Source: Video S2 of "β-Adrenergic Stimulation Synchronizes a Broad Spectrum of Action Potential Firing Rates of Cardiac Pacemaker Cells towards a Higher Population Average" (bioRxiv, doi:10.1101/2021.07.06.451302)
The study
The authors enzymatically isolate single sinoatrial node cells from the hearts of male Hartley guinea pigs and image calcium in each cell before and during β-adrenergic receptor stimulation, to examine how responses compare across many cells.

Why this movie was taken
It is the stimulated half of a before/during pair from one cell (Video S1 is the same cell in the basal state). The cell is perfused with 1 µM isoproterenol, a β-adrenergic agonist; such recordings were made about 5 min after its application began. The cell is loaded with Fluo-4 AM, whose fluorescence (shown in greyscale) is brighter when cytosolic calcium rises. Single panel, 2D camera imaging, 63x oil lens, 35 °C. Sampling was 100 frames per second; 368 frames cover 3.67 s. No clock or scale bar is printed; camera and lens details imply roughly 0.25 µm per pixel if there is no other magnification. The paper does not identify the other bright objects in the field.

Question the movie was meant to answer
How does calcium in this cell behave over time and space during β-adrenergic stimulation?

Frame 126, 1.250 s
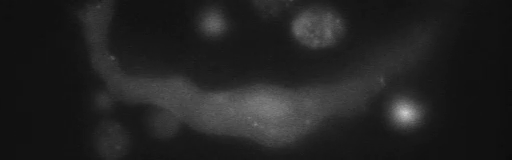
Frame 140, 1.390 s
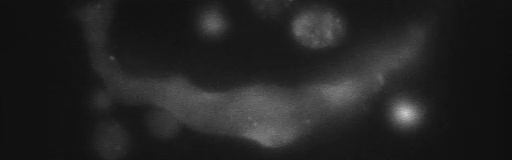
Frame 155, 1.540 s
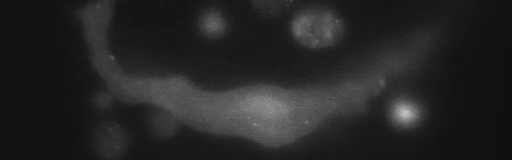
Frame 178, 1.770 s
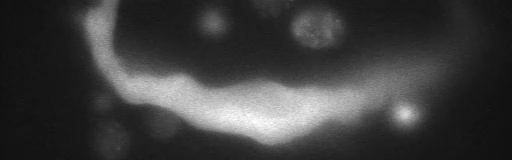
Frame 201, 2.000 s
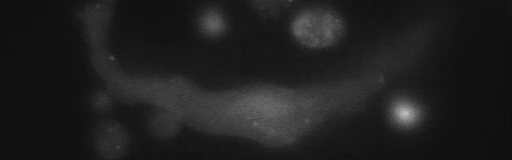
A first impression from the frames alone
A release that starts while the previous beat is still clearing keeps recruiting and runs into the next beat. Seen: release begins about 0.16 s after the fourth upstroke while the rest of the cell still dims. It is a compact front on the concave edge at 1.670 s, crosses the middle by about 1.700 s, and the fifth cell-wide transient follows by 1.760-1.770 s. The speed is roughly 200 µm/s if the estimated scale holds. Known: PKA can sensitise ryanodine receptors and speed SR refilling, and most cardiac waves are nearer 100 µm/s. Inference: in this one cycle, calcium release almost bridges two beats and supplies exchanger current through much of diastole. This resembles wave-like release joined to the normal clock more than brief late-diastolic sparks. The interval was about 0.35 s, no shorter than the cycle before, so a causal effect on rate is not shown.

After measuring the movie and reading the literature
A calcium wave that links two heartbeats
In one of nine beat-to-beat intervals of one stimulated heart pacemaker cell, a spot of calcium release lit up while the previous beat was still fading, travelled steadily along the cell for about 0.18 s, and was overtaken by the next beat, which was weaker where the wave had just passed.

What cannot be tested comes first: there is no voltage record and no blocker, so the channel, the exchanger current and any effect on beat timing stay unproven. Everything below rests on one event, in one of nine intervals, in one cell.

Pacemaker cells release small puffs of stored calcium between beats. These are thought to feed current through the sodium-calcium exchanger and help bring on the next beat. The first reader saw one that began unusually early and ran into the following beat.

The observation holds. In interval 4 a spot of release appears on the concave side of the right arm 140-160 ms after the fourth upstroke, while the rest of the cell is still dimming. It moves as one unbroken front past the bright centre at a constant 666 pixels per second, about 167 µm/s at the estimated scale. Cell movement is under one pixel for most of the journey, though larger in the first frames. It lasts 180 ms; no other event in this movie exceeds 90 ms.

The ending needs a correction. The front does not simply grow into beat 5. At 1.71-1.72 s separate distant sites light, and the whole cell follows within 30-40 ms, as if membrane voltage takes over; that last step is inference.

The link to rate is not supported. The preceding interval was equally short without a wave. More release goes with shorter intervals here (rho -0.66, p 0.054), but not in another stimulated cell (rho +0.37).

A further measurement is suggestive. Where the wave had passed 60-80 ms earlier, the next beat's rise was about half its usual size; at 120-140 ms it was 84-93%; off the path 87-102%. Store depletion or channel refractoriness would fit. Against it, the oldest points were low again (77-83%), and a wider scan did not find the effect in S8 (0 of 8 beats) or S1 (0 of 5), and in only 1 of 4 beats of S6.

None of five other movies shows the full form. The same cell before drug has only brief late releases; two stimulated cells have shorter merging releases; a third has none.

Figure 1B plots an unremarked shoulder in this interval, and the methods count releases that merge with the next beat. Earlier work from this field describes small travelling waves that die out or merge into the next transient, and reports that early releases are usually smaller and shorter than late ones. This is an extreme member of a known class, of interest mainly as an exception to that average.

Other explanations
1. Several unconnected releases that mimic motion: 0.05. Against: continuous track in 10 ms steps, constant speed. True only of the last 20-30 ms, when distant sites fire separately.
2. Contraction or focus movement: 0.03. For: the arm still moves 2-4 px at onset. Against: <1 px during most travel, signal up to 79 grey levels.
3. The wave helps bring on beat 5 through exchanger current: 0.3. For: diastolic release versus interval rho -0.66, p 0.054, n=9; S6 short interval (3 intervals only). Against: interval 3 equally short without it; S8 rho +0.37, p 0.37; no voltage.
4. The wave merely coincides with a normally timed beat: 0.65. For: intervals 3 and 5 (35, 36 frames).
5. The local weakening is chance or beat variation rather than store depletion/refractoriness: 0.25. Against: strongest drop sits on the path. For: non-monotonic ages. In the wider scan of sites with prior release, relative next-beat peak was 1.02, 0.96, 0.85, 0.88, 0.77, untestable, 0.94, 0.82 for beats 2-9 here (<=0.88 in 4 of 7), <=0.88 in 1 of 4 beats of S6, 0 of 8 in S8 and 0 of 5 in S1; the S6/S8 comparison sites were too noisy for pooled means to be valid.

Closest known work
Nearest: PMC5500000 (opened, passages): 2D camera imaging of rabbit and guinea-pig pacemaker cells; some LCRs 'behave like small waves that travel a variable distance within the cell before either dying out or merging into the oncoming whole cell Ca2+ transient'. Same: class, species, fate. Left as new: only that one release began during decay of the prior beat and lasted most of diastole, with a locally weaker next beat.
PMC3695077 (opened, passages): early LCRs (before the global nadir) are about half of all, but smaller and shorter than late ones; mean duration 44 ms; some terminate early, many late ones merge. This event starts before the nadir yet is the longest and largest in the movie: an exception to that average.
PMC5612473 (opened, passages): guinea-pig cells in 1 uM isoproterenol; LCR size up 45%, period shorter. No such wave in the passages read.
PMC5562330 (opened, passages): LCRs propagate locally 'but do not form global waves'; in the model, early simple releases come from incompletely filled stores, complex ones arise throughout diastole.
PMC6121616 (opened, passages): LCRs as wavelets of 4-15 um.
PMC5796647 (abstract only): sites recovering early from refractoriness in ventricular cells.

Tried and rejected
Frame duplication, saturation. Motion, left open only for the first 2-3 frames. That the wave shortened its interval: not supported (interval 3 equal). That the front itself becomes beat 5: distant sites fire ahead of it. Generalising local weakening: failed or not valid outside the main movie. First event detector was contaminated by bright round objects and the moving arm; replaced. Searches for refractoriness, restitution or wave-transient collision in pacemaker cells gave no direct match. Not possible here: voltage, blockers, full motion-corrected midline transform. No new measurement was made after the first submission.

